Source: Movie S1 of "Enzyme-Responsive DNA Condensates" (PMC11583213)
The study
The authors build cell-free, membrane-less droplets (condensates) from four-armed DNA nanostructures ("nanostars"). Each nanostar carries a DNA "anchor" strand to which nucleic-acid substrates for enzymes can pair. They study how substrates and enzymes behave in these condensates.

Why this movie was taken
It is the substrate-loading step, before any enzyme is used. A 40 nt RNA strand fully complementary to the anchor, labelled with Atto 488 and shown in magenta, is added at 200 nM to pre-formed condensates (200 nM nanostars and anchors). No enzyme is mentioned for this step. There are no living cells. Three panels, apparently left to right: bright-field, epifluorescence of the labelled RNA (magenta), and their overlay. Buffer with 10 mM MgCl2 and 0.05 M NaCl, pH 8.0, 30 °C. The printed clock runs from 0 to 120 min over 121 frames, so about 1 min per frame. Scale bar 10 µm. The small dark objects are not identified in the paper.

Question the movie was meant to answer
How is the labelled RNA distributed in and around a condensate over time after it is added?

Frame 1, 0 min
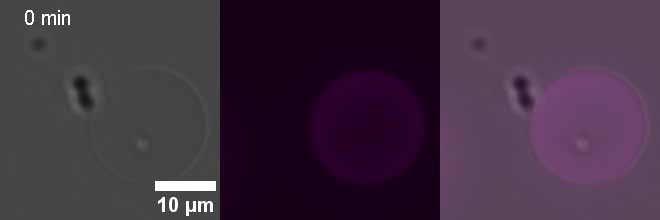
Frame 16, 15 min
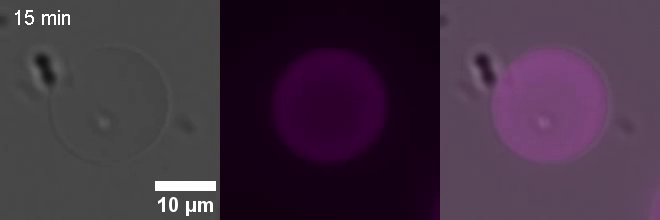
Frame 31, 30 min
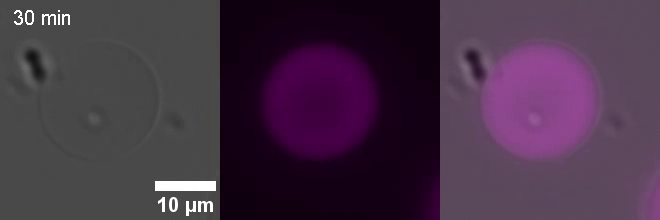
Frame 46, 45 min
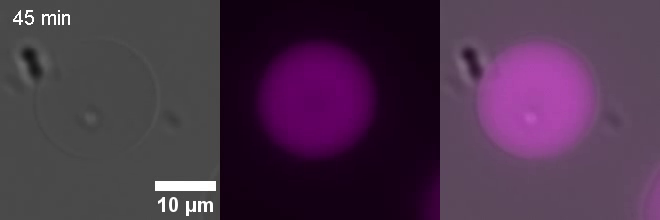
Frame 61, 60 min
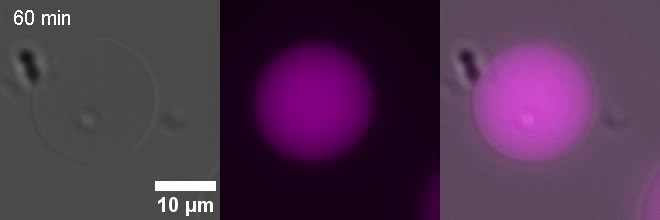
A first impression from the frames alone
The outer zone keeps brightening long after a saturated shell should have levelled off there. Seen: at 0-15 min the ring is already brighter than the core, yet the zone just inside the edge is clearly brighter again at 30, 45 and 60 min. Geometry: near the edge of a sphere the light path lies wholly within the outer shell. Once a shell is deeper than about a tenth of the radius, further inward thickening adds no material to that path. The notes estimate 1-2 µm at the start and about 2 µm at 15 min on a radius of about 9.5 µm, so the outermost signal should then stay nearly flat if outer anchors filled first and a front moved inward. The notes attribute outer brightening to material above and below focus, but that argument fails closest to the edge. Inference: outer anchors were probably only partly occupied while RNA was already passing inward. Partial, reaction-limited capture or exchange between anchors would do this, so the simple saturated-front reading weakens. A rise in Atto 488 brightness per strand, or blurred light spilling outward from the filling centre, are the main alternatives.

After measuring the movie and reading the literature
Outer shell fills only partly while RNA enters
In this droplet the rim keeps brightening for about an hour, which fits binding sites that fill gradually over a zone one to two micrometres deep rather than all at once behind a sharp inward-moving front.

What could not be tested comes first: there are no confocal sections, no measured point-spread function, no raw camera data and no second-colour RNA chase. The movies can show how the rim fills, not why.

The first reader saw the rim of one droplet brighten long after a filled outer shell should have stopped doing so. The pixels agree. Just inside the edge the signal is 31% of its final value at clock 0, 45% at 15 min, 64% at 30 min and 90% at 60 min. Meanwhile the brightest ring moves inward and reaches the centre by about 60 min, so an inward wave is real as well.

The geometric argument needed a test against blur. I calibrated a sphere-plus-defocus model on the late, evenly loaded droplet. Given the measured uptake, a filled shell should give 56-66% at 15 min and 76-92% at 30 min near the edge, even with cones as wide as the 0.95 NA objective allows. The observed 45% and 64% are lower, and a nonlinear display does not close the gap.

A strand that diffuses faster than it binds slips past empty anchors, so its front is a gradient, not a wall. A diffusion-with-binding model fits best with a zone about one sixth of the radius, near 1.6 µm; a sharp front fits three times worse. Across 3 of 3 single-strand droplets the best zone is finite. The long brightening is not general, however: it is clear for 40 nt, moderate for 14 nt and absent after about 20 min for 25 nt.

Several measurements resist the simple model. At 40-55 min the outer zone stays near 0.8 when it should be almost full, and the loading clock accelerates. The background drops early and then stays flat although uptake continues, which leaves the supply of RNA unresolved.

Dye brightening is unlikely: once free strands are sequestered, the rim of another droplet is flat for 60 min, 163 to 160 grey levels, and the no-enzyme control is flat. That test used Atto 647, not Atto 488.

'Partly occupied while RNA was passing inward' is therefore supported for this droplet. Choosing slow capture over exchange is inference. The source plots I(r,t) for this droplet but describes only an inward front. The nearest paper, from 2022, already models finite binding rates that blur the front. What remains is a useful correction to the filled-shell cartoon, not a new mechanism.

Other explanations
1. Exchange of RNA from outer to inner anchors (about 12%). For: graded occupancy, outer zone near 0.8 until the core fills. Against: not needed; stopped patterns hold for an hour, although a stopper need not block direct anchor-to-anchor transfer. Not separable here.
2. Filled shell with rising brightness per bound strand (about 8%). For: free front plus free brightness fits fairly well (rms 2.05-2.09 against 1.49-1.50 for phi 6). Against: needs about 66% of the volume filled at clock 0 and a threefold brightness rise; stopper movie rim flat (1 droplet, Atto 647); no-enzyme control flat for about 80 min after loading (Fig. S3b); early partial filling with three dyes. Not tested directly for Atto 488 during loading.
3. Optics, focus, swelling or uneven anchors (about 8%). For: ring grows about 3-5%; true display scaling unknown, and the late profile without blur prefers exponent 1.25 (rms 0.50 against 1.14). Against: a few per cent in radius cannot give a threefold near-edge rise; the gap survives exponents 1.25 and 1.5.
4. Saturated shell plus blur spilling outward (about 5%). For: widefield blur is real and narrows the gap (prediction at 30 min drops from 0.92 to 0.76). Against: observed 0.64 is still lower. This uptake-matched test was run for the main droplet only.
Other or unknown: about 2%.

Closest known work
Nearest: PMC9523701 (opened), Leathers 2022: DNA condensates loaded with 16-40 nt strands, confocal, fitted with D, k_on and entry rate k_in; says finite reaction rates blur the front. Same: mechanism, geometry, strand length, modelling. Differs: amphiphilic nanostructures, DNA strands in excess, confocal, normalised profiles. Left as new: only an occupancy estimate of the outer zone over time for an RNA strand in nanostar condensates.
PMC12373509 (opened), 2025: ssDNA condensates take up complementary strands with an ultrasharp, linearly moving front. Same: complementary-strand uptake. Differs: sharp front with a material transition, unlike the graded profile here.
PMC11583213 (source, opened): plots the data, no occupancy analysis found.
PMC7260366 (search result only, not opened): uneven probe hybridisation on chips and in gels.

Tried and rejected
Sharp saturated front of fixed amplitude: rms 2.6-7.7 grey levels at 0-50 min against 0.7-1.5 for a two-level shell, which has two more free amplitudes. Blur cones up to tan 1.0, about that of the 0.95 NA objective. Display exponents 1.25 and 1.5: they raise the observed values, but raise the filled-shell prediction more. Rising brightness: stopper movie flat. Near-uniform filling (phi 1-2): rms 4.2-5.0 in the main movie; in 14 nt it is only modestly worse (phi 2 2.07-2.33 against 1.53-1.58). Innermost shells of the inversion are noisy and not interpreted. No k_on was derived because the anchor concentration inside the condensate is not known.

